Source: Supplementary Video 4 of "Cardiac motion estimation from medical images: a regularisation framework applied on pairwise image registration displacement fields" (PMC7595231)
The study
The authors develop a computational add-on step for following heart wall motion in image series. It fits a smooth, cyclic motion model to displacements measured between pairs of images. They try it on human, chick and zebrafish hearts.

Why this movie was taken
It is one of two zebrafish videos. The heart is from a transgenic embryo, 5 days post fertilisation, with EGFP in the myocardium (myl7 promoter; grey to white), imaged by line-scan focal-modulation microscopy. Three beats were averaged into one cycle. Three panels show the same image with a red overlay for the ventricle: left, "Init" (first model fit); middle, "Consistency Correction" (model after further optimisation); right, "Manual" (segmentation by hand). The number on top is the frame, 1 to 26; the 4D images were made at 50 frames/s, but no clock is printed. Scale bar 50 µm; axis units are not stated. Which of the three embryos and which plane is shown is unsure.

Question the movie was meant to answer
How does the ventricle region move and change over the cycle, and how do the two computed overlays compare with the manual one and with the fluorescent wall?

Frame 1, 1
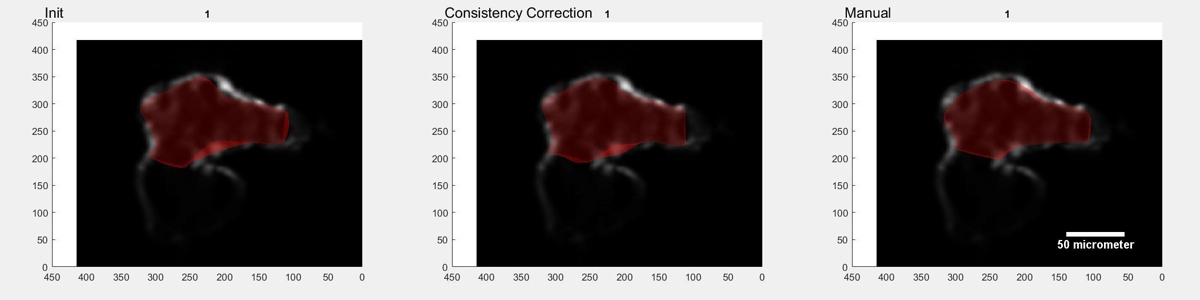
This is the two-chambered heart of a 5-day zebrafish embryo, with cardiomyocytes lit by myl7-driven EGFP while blood and endocardium stay dark. In such hearts the thin-walled atrium contracts first and fills the ventricle through the atrioventricular canal. The impulse spreads slowly there and then quickly across the ventricle (PMC4161048), whose thicker wall ejects into the outflow tract, with valves limiting backflow. The movie asks whether a smooth, cyclic model can follow this deformation. If 26 frames at 50 frames/s span one beat, it lasts about half a second.

The marked ventricle has a broad body, roughly 125 µm long, narrowing to an end with no myocardial wall closing it, probably the outflow side. The fainter, thin-walled loop below is probably the atrium. Their walls meet at the base of the ventricle, where the atrioventricular opening should lie. Patchy signal inside the ventricle may be early trabeculae or myocardium blurred from nearby planes.

The atrium looks roomy and the ventricular cavity is not collapsed, but one frame cannot tell filling from ejection. The overlays largely agree. Init reaches slightly further toward the atrium than Manual, with the corrected model between, and Init leaves part of the brightest outer wall uncovered where Manual covers more of it.

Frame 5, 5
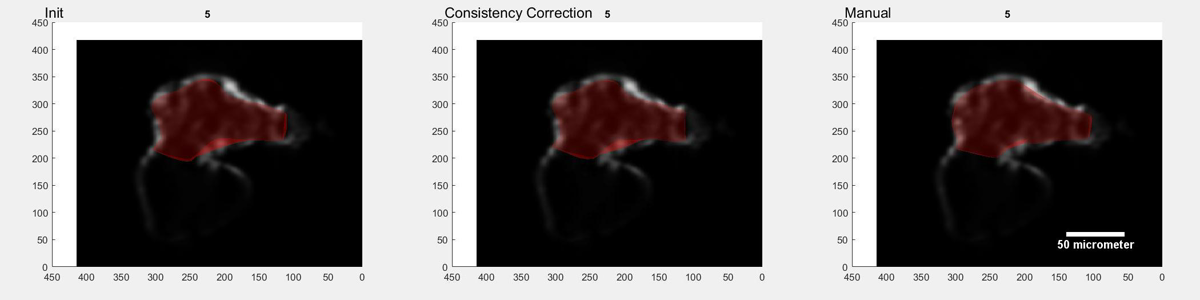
The ventricle is probably in systole, with its marked area falling by about 15% in the models and less in Manual. Its rounded end opposite the outflow moves inward by roughly 8 µm at a fairly steady pace. The base lifts away from the atrium, while the outflow end barely moves, so the chamber shortens towards its outlet. The brightest part of the outer wall takes part: it shifts about 3–6 µm toward the outlet, spreads to roughly twice its length and dims slightly. The patchy signal inside strengthens. Ventricular cardiomyocytes shortening together after calcium release would give this; motion through the plane could add to it, and neither blood flow nor valves are visible.

The atrium changes the opposite way: its wall on the outflow side bows outward by about 6–8 µm and its roof rises with the ventricular base. This suggests that it is relaxing and refilling, perhaps helped by the pull of the ventricle, and it argues against ventricular filling at this point.

All three overlays follow the retreat of the ventricle's rounded end. At the base, Init lifts more than Manual, which hardly moves there, so their earlier gap narrows. The corrected model stays closer to Manual, and Init still misses the bright outer wall.

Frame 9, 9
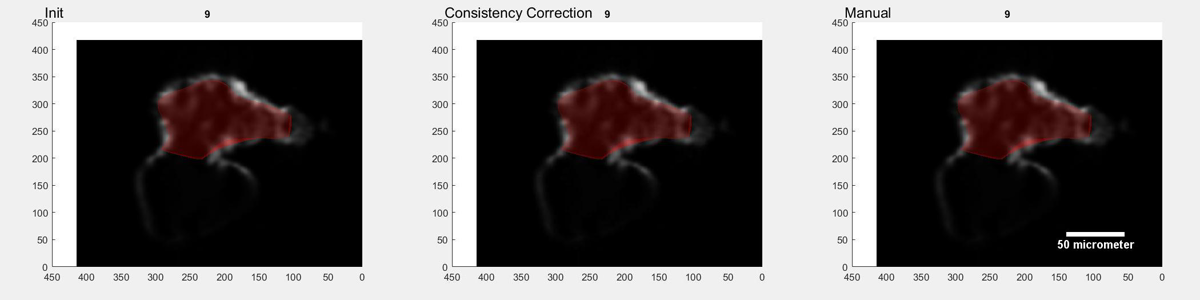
Ventricular systole is probably nearing its end. The rounded end advances about 5–6 µm toward the outlet, but the outlet wall moves 3 µm the same way, so the chamber shortens by only 2–3 µm and partly slides as a whole. The marked area is already close to flat. The brightest part of the outer wall slides about 6 µm, slowing in the last step, and its distance to the outlet falls by a little under a tenth, while the patchy signal in the outlet segment grows by about a third. Cardiomyocytes there are probably still shortening and crowding together, although tissue moving through the plane could mimic this. The rounded end also turns slightly concave near the base, so shortening is uneven.

The atrium keeps widening: its outflow-side wall bows out about 5 µm more while the opposite wall stays put, supporting continued atrial filling.

At this frame both model outlines coincide almost exactly with Manual, after differing from it until the frame before. So sudden a match suggests that this hand tracing seeded the models rather than that they arrived at it independently. Manual alternately includes and omits rounded-end wall, and now leaves the bright outer wall uncovered too, so small mismatches partly reflect hand tracing.

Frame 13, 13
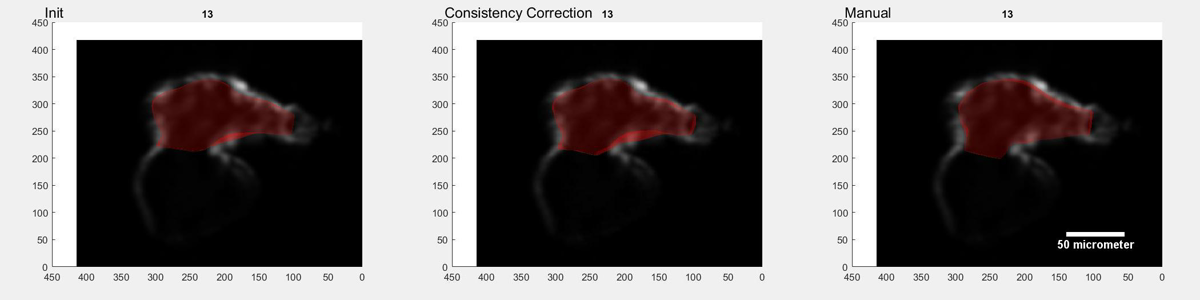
The ventricle probably passes from end-systole into early relaxation. The brightest outer wall, which had been sliding toward the outlet, now stays put, so shortening there has stopped. The rounded end then reverses, creeping at first and moving fastest in the last step, for roughly 5–7 µm outward. Its concavity follows, consistent with cardiomyocytes clearing calcium and stored elastic strain recoiling. Release is uneven: the outlet edge of the tissue still drifts about 3 µm onward, and the base keeps lifting by about 4–5 µm.

The atrium stops widening. Its outflow-side wall finally fades and appears doubled, with a second line about 10 µm inside the first. This may be the start of atrial contraction, but averaging beats whose walls are slightly out of step, or motion through the plane, could produce it too.

Both models follow the rounded end's recoil. Manual instead keeps moving inward by about 4 µm until the reversal has begun, then returns to where it started, and so leaves wall uncovered. At the base Init lifts most, the corrected model less, and Manual stays lowest.

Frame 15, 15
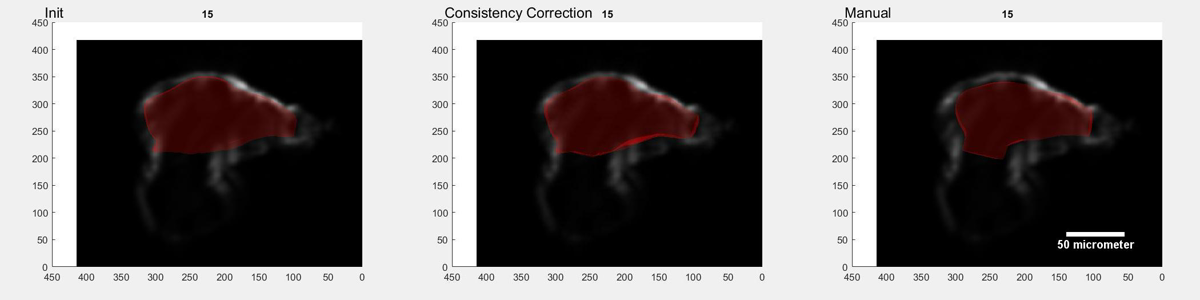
The ventricle is now probably relaxing quickly and filling. It opens in both directions: the rounded end moves outward by about 10–13 µm over two frames, faster than the initial recoil, and the wall between the atrioventricular opening and the outlet swings outward by about 14 µm, so the narrow outlet segment widens from roughly 37 to 54 µm. The patchy signal inside fades into a darker cavity, the wall thins over the roof, and the bright outer patch stretches lengthwise while staying in place. This fits relaxed cardiomyocytes being stretched as blood enters, though wall leaving the focal plane could also dim the signal.

The atrium probably contributes by contracting. On its outflow side, the inner line strengthens and shifts inward by roughly 15 µm as the outer one fades, favouring real contraction, with the doubling perhaps a ghost from averaged beats. The opposite atrial wall moves inward too, by about 8 µm beside the canal and very little lower down. The myocardium on both sides of the atrioventricular opening also thickens and reaches further toward the atrium, so descent of the ventricular base could explain part of this.

Both models follow the rounded end by about 7 µm; Manual hardly moves, leaving a gap beneath the wall. At the base, Init flattens while Manual still reaches furthest.

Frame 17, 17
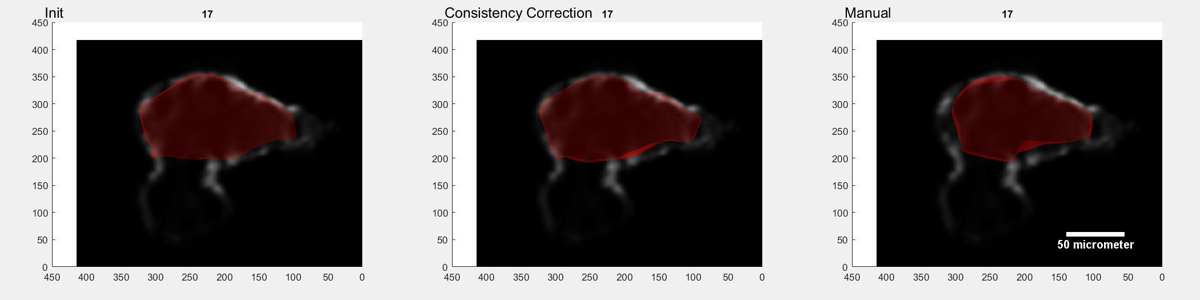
Ventricular filling probably continues but is slowing. The rounded end still moves outward, by up to about 4 µm in two frames and far less than before, and the base sinks about 2–3 µm while the roof and bright outer wall hold still. The flank above the atrioventricular opening loses its concavity, as expected if relaxed myocardium is pushed out by incoming blood, and stiffening with stretch could explain the slowdown.

The atrium probably keeps contracting: its outflow-side wall moves in another 3 µm and is now a single line, favouring the earlier view that the doubling was an averaging ghost, and the opposite wall moves in by a similar amount. The walls beside the opening also close in by about 7 µm, sharpening the notch between the chambers. Canal cardiomyocytes may be shortening too, though a shift through the plane could mimic this.

At the base, Init drops most and nearly reaches the other two. Manual expands over the roof but still leaves rounded-end wall uncovered, by about 13 µm, while both models follow that end.

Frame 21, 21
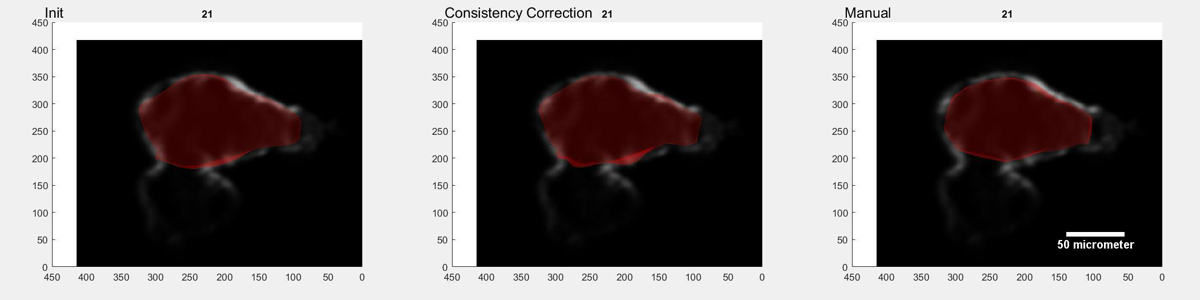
The ventricle has probably reached end-diastole. Its rounded end, roof and bright outer wall hold almost still, so the filling that was slowing earlier has essentially stopped, and nothing yet clearly shows renewed ventricular shortening. The outlet segment is at its widest, about 55 µm.

The atrium, by contrast, appears to be switching from contraction to relaxation. Its outflow-side wall changes little at first, then swings outward next to the ventricular base, by roughly 10 µm at its lower part, nearly all of it in the second half of the interval. That matches the outward bowing seen early in the cycle and fits atrial cardiomyocytes relengthening. The walls beside the atrioventricular opening draw about 3 µm closer, mostly before the atrial wall swings out, and then hold at roughly 41 µm. Canal myocardium may therefore stay contracted while the atrium lets go, as its slow conduction would allow, but a shift through the plane could mimic this, and valve closure cannot be seen.

Manual now expands at the rounded end although the tissue there barely moves, a late catch-up by hand tracing. Init pushes its base toward the atrium and again reaches beyond Manual; the corrected model moves less. Init also extends its outlet edge by about 5 µm although the outlet wall stays in place.

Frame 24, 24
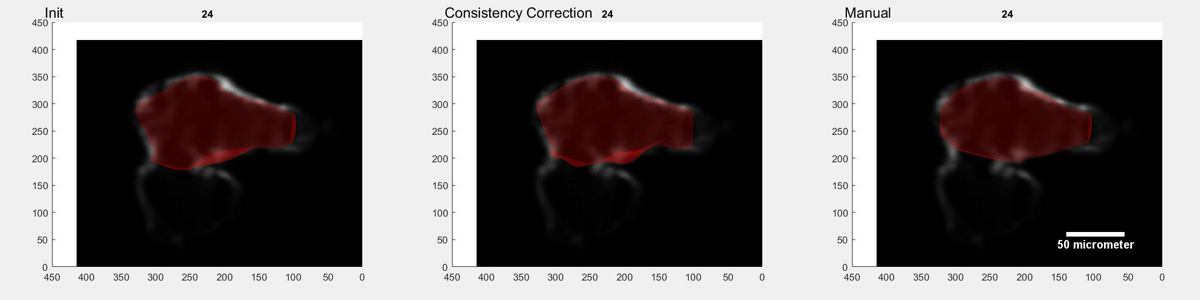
The ventricle is probably moving from end-diastole into the earliest part of its next contraction. Its rounded end and roof stay almost still, while the outlet wall draws back about 5 µm toward them and the outlet segment narrows from about 55 to 46 µm. The bright outer wall first spreads and dims, then reappears about 10 µm further back, more compact and intense. Patchy signal begins to return inside. The outer wall of the body shortens while the stretch from the bright patch to the outlet lengthens by about 3 µm, so the body may be pulling on the outlet segment; yet that segment is narrowing at the same time, so which part shortens first is unclear. A swing of the heart through the plane could give the same picture, and ejection itself is not visible.

The atrium gains up to about 7 µm on the outflow side, mostly early, and then holds a smooth arc, supporting relaxation. Both lips of the atrioventricular opening shift about 8 µm toward the rounded end, keeping their spacing, so canal narrowing has not continued.

Both models draw in their outlet edge with the tissue, whereas Manual's stays fixed. At the base, Init still reaches furthest toward the atrium.

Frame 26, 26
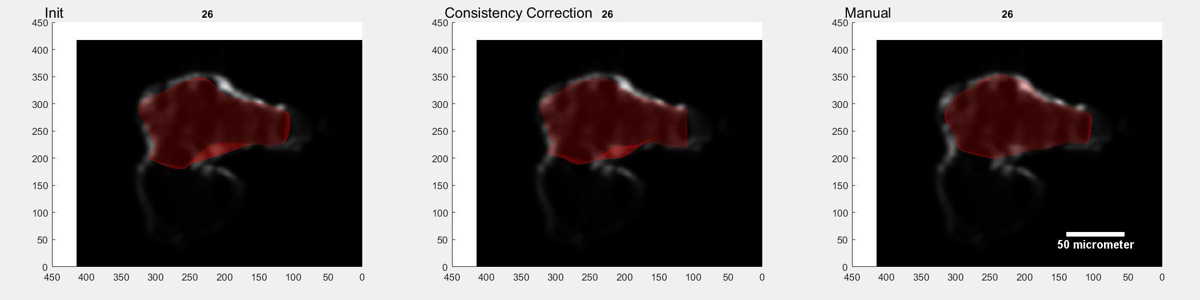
The ventricle is probably starting its next systole. Both ends now draw toward each other: the outlet wall moves back a further 2–3 µm, and the rounded end moves in by about 3 µm with a slight hollow reappearing on its flank. The outlet segment also keeps narrowing, from about 46 to 40 µm, so the chamber is shrinking across as well as along its length. The bright outer wall slows nearly to a stop, and the segment between it and the outlet, stretched earlier, shortens very slightly. Contraction now shared by body and outlet segment could explain this, though motion through the plane is not excluded. Patchy signal inside strengthens, consistent with trabeculae thickening or crowding together; ejection itself is not visible.

The atrium widens by about 2–3 µm on its outflow side and the neighbouring canal lip rises about 3 µm, supporting filling as the ventricular base lifts. This leads naturally into the motion seen at the start, supporting one beat per 26 frames.

Both models follow the two ends inward. Manual pulls in at the rounded end, leaving wall uncovered, but now covers the bright outer wall; its outlet stays fixed. Init still reaches furthest toward the atrium.

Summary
In this 5-day zebrafish heart, two chambers of myl7-EGFP cardiomyocytes move in near opposition. Frame numbers follow; at 50 frames/s the 26-frame cycle would last about 0.5 s.

In frames 1–11 or so, the ventricle probably contracts, slowing after about 7. Its rounded end moves toward the outlet, its base lifts and its bright outer wall slides the same way, while the atrium widens, perhaps helped by the lifting base. Around frames 10–13 shortening stops and recoil begins. By 13–15 the rounded end moves out 10 µm or more, the outlet segment widens by about 17 µm, the chamber darkens inside and both atrial walls move inward beside the canal, consistent with relaxation and atrial filling of the ventricle. Filling slows by 17 and has essentially stopped by 21, as the atrium begins to relax. In 22–26 the outlet segment narrows and its wall draws back, then the rounded end moves in: probably the next systole. Frame 26 closely resembles frame 1, as expected for one averaged beat, so contraction runs from about 22 round to about 10.

Blood, valves and calcium are not visible, so these phases are inferred from wall motion.

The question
The movie answers this partly. From fullest to smallest, the ventricle loses roughly 15–20% of its length but about 40% of the width of its outlet segment, so narrowing matters at least as much as shortening; lengthwise motion dominates only in frames 1–5. The marked area falls by about 36% in the models and 30% in Manual. Both models follow the rounded end smoothly, within about 4 µm of the wall. Manual often lags: at 15–17 it lies up to 13 µm inside the rounded-end wall, largely caught up by 18, and its outlet edge stays nearly fixed, whereas the models carry theirs with the wall but somewhat too far at 21. At the base, Init swings most (about 16 µm), the corrected model less (11 µm) and Manual least (4 µm). The near-perfect match at 9 appears in that frame alone, as does a single such frame in the companion zebrafish video, so it probably marks the tracing used to start the models and says nothing about accuracy. Elsewhere each model shares about 82–91% of its combined area with Manual, with no clear difference between the two. One plane cannot rank them, and Manual is not an error-free reference.

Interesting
First, between frames 21 and 24 the bright outer wall moves back about 10 µm while its distance to the outlet grows by about 3 µm, and the outlet segment narrows meanwhile. The body may shorten lengthwise as the outlet segment tightens around its girth, rather than one region simply leading. Confidence is low to moderate, because motion through the plane could mimic it. Voltage or calcium imaging with 3D cell tracking would test it.

Second, the atrioventricular opening is widest at about 14 (near 53 µm), narrows to about 41 µm by 19, mostly during atrial contraction, and stays narrow to 24 as the atrium relaxes. Sustained canal contraction could help limit backflow while valves mature. Confidence is low to moderate. Imaging canal calcium, valve leaflets and blood cells together would test this.

Third, patchy signal inside the ventricle is strong at 9, nearly gone at 15–21 and back by 26. Early trabeculae may crowd together in systole and spread in diastole. Confidence is moderate that the change follows the beat, low on its cause. Volumetric imaging with a membrane marker would help, compared with trabeculation-deficient erbb2 mutants, allowing for their weaker contraction at this age (PMC5988815).

